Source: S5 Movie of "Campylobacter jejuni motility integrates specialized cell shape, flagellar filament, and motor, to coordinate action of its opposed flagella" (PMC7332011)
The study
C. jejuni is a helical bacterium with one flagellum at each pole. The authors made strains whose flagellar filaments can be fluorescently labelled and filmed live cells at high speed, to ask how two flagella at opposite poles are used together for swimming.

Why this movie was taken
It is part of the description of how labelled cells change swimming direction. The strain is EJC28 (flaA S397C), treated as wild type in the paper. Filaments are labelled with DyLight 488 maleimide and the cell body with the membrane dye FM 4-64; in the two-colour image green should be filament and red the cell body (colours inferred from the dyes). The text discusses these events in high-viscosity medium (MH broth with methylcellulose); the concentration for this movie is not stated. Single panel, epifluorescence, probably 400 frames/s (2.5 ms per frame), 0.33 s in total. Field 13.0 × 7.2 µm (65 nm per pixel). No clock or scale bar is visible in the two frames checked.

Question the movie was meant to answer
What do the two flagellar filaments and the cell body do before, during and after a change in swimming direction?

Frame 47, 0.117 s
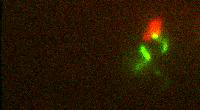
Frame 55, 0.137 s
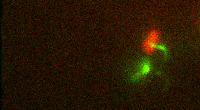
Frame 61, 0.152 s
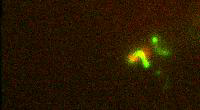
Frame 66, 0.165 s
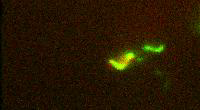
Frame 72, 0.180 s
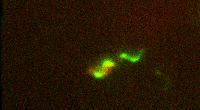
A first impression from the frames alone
The body runs over its own filament as that filament wraps. Between about 0.140 and 0.152 s the outstretched filament ahead of the reversed body becomes a bent strand over the body. By eye, the filament's bulk moves only about half as far in the medium as the body, which advances roughly 0.75 µm toward it in 10 ms while turning its axis. The folding takes less than one turn at the later rotation rate, with no travelling turn resolved until afterward. So wrapping here may be partly the cell body swimming into a filament held by viscous drag, with the hook or filament base bending, rather than the filament sweeping back around a passive body. The notes describe the filament swinging back. The lab-frame comparison suggests the body's own motion supplies much of the relative displacement. The mechanism is a guess.

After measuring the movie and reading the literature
Cell keeps swimming while its flagellum wraps
In the two Campylobacter reversals that could be measured, the body had already swum nearly 2 micrometres back toward its leading flagellum before that flagellum was wrapped, so the body's own advance makes up much of the closing motion, although the flagellum's far end also swings backward and a flagellum that is not turning did not wrap.

When this cell reverses, the filament that had trailed now lies ahead and must fold back to wrap. The first reader suggested that the body partly swims over it. That is partly right.

What goes against a stronger claim comes first. I had read the filament's free end as retreating faster than the body advances. That depends on the start frame: it holds in 8 of 18 windows and fails in 10. Frame 56 is an extreme of the filament's own rotation, which alone moved the far end about 0.8 µm. In S6 the signal fades too much for that claim.

What survives is firmer. In the main event the body advances 0.76 µm in 10 ms and 1.06 µm in 12.5 ms, turning about 57°, at 76-98 µm/s, close to its later running speed. The filament is not carried forward and is not fixed: centroid and far end move net rearward in 18 of 18 windows. The body supplies 0.40-0.85 of the closing motion by centroid, or 0.33-0.77 by far end. So the body's motion supplies much of it, but no single fraction can be defended. The fold is not shown to take under one turn: the later rate of about 120 Hz gives 1.2-1.5 turns.

In 2 of 2 measured switches the cell was already moving before the wrap: 1.93 µm in 32.5 ms here and 1.8 µm in about 50 ms in S6. S9 is one control cell. With a paralysed leading filament, its body travels 13.3 µm while the filament stays folded back beside it without winding. Advance seems enough to keep a filament folded back; winding appears to need rotation.

The source paper already says that rotation and drag together drive wrapping and that dead filaments are dragged alongside. Fig 2 shows what looks like this event, without displacements. The authors' reply says cells halt and wrap within several milliseconds, before moving fast. These two switches do not fit that description; I did not measure the one-flagellum cells on which they also rely. P. putida pullers are known to wrap by bending near the attachment while moving, and models buckle the hook by torque.

What is left as new is small: displacement numbers for one switch and late timing in two. Cause is untested. Displacement share is not force share, the images are 2D and saturated, and bend site and motor sense are inferred. Faster raw recordings, and fold times in one- against two-flagellum cells, would decide whether the rear flagellum's push matters.

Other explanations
(1) Passive run-over of a filament held by drag, about 0.15. For: body share 0.80-0.85 by centroid with starts 51-54 and end 60; in S9 a filament stays folded back during advance. Against: net rearward filament motion in 18 of 18 windows; S9 does not wrap (1 cell; the cause of its paralysis, and whether it was otherwise normal, is unknown).
(2) Pure motor-driven sweep round a stopped or slow body, about 0.10. For: authors state that cells halt or do not move and that wrapping comes within milliseconds, including in one-flagellum cells. Against: body at 76-98 µm/s in this fold, and 1.8-1.9 µm travelled before wrapping in 2 of 2 switches. One-flagellum cells were not measured by me.
(3) Rearward sweep mostly a projection/rotation effect of a roughly 120 Hz helix, about 0.15. For: frame 56 is a rotation extreme, frames 58-59 end-on, S6 signal loss. Against: sign is the same for all start frames in the main movie and the wrap persists. This rival affects the filament's share, not the body's advance.

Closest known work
Nearest: PMC7332011 (source, opened): rotation plus drag wraps the filament and dead filaments are dragged alongside; lacks the kinematics and describes a halted cell. PMC5711944 (P. putida, opened at passages): a moving puller's bundle bends strongly near its attachment, then coils as the cell moves on; one-pole tuft, no displacement shares in the passages read. PMC9021275 (model, opened at passages): torque above a hook-dependent threshold buckles and wraps the flagellum; no opposite flagellum. PMC6158295 (H. suis, bipolar, opened at passages): extended and wrapped bundles exchange at reversals; sheathed bundles. LEFT AS NEW: numbers for body and filament displacement in one wild-type C. jejuni switch, and the late timing in two.

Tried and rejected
'Filament end outruns the body' as a general statement: true in 8 of 18 windows in the main movie and 8 of 32 in S6. S6 far-end retreat of 1.57 µm: withdrawn, because the filament mask is nearly empty by frame 61. Passive run-over as sole cause. 'Less than one turn'. Uncorrected red tracking (filament bleeds in, about 78 counts at saturation). Filament tracking in frames 46-50 and from 63 on (jumps to or merges with the other filament). Stage drift: debris and S6 static cells show no comparable shift. S9 tracking misses about a quarter of frames.

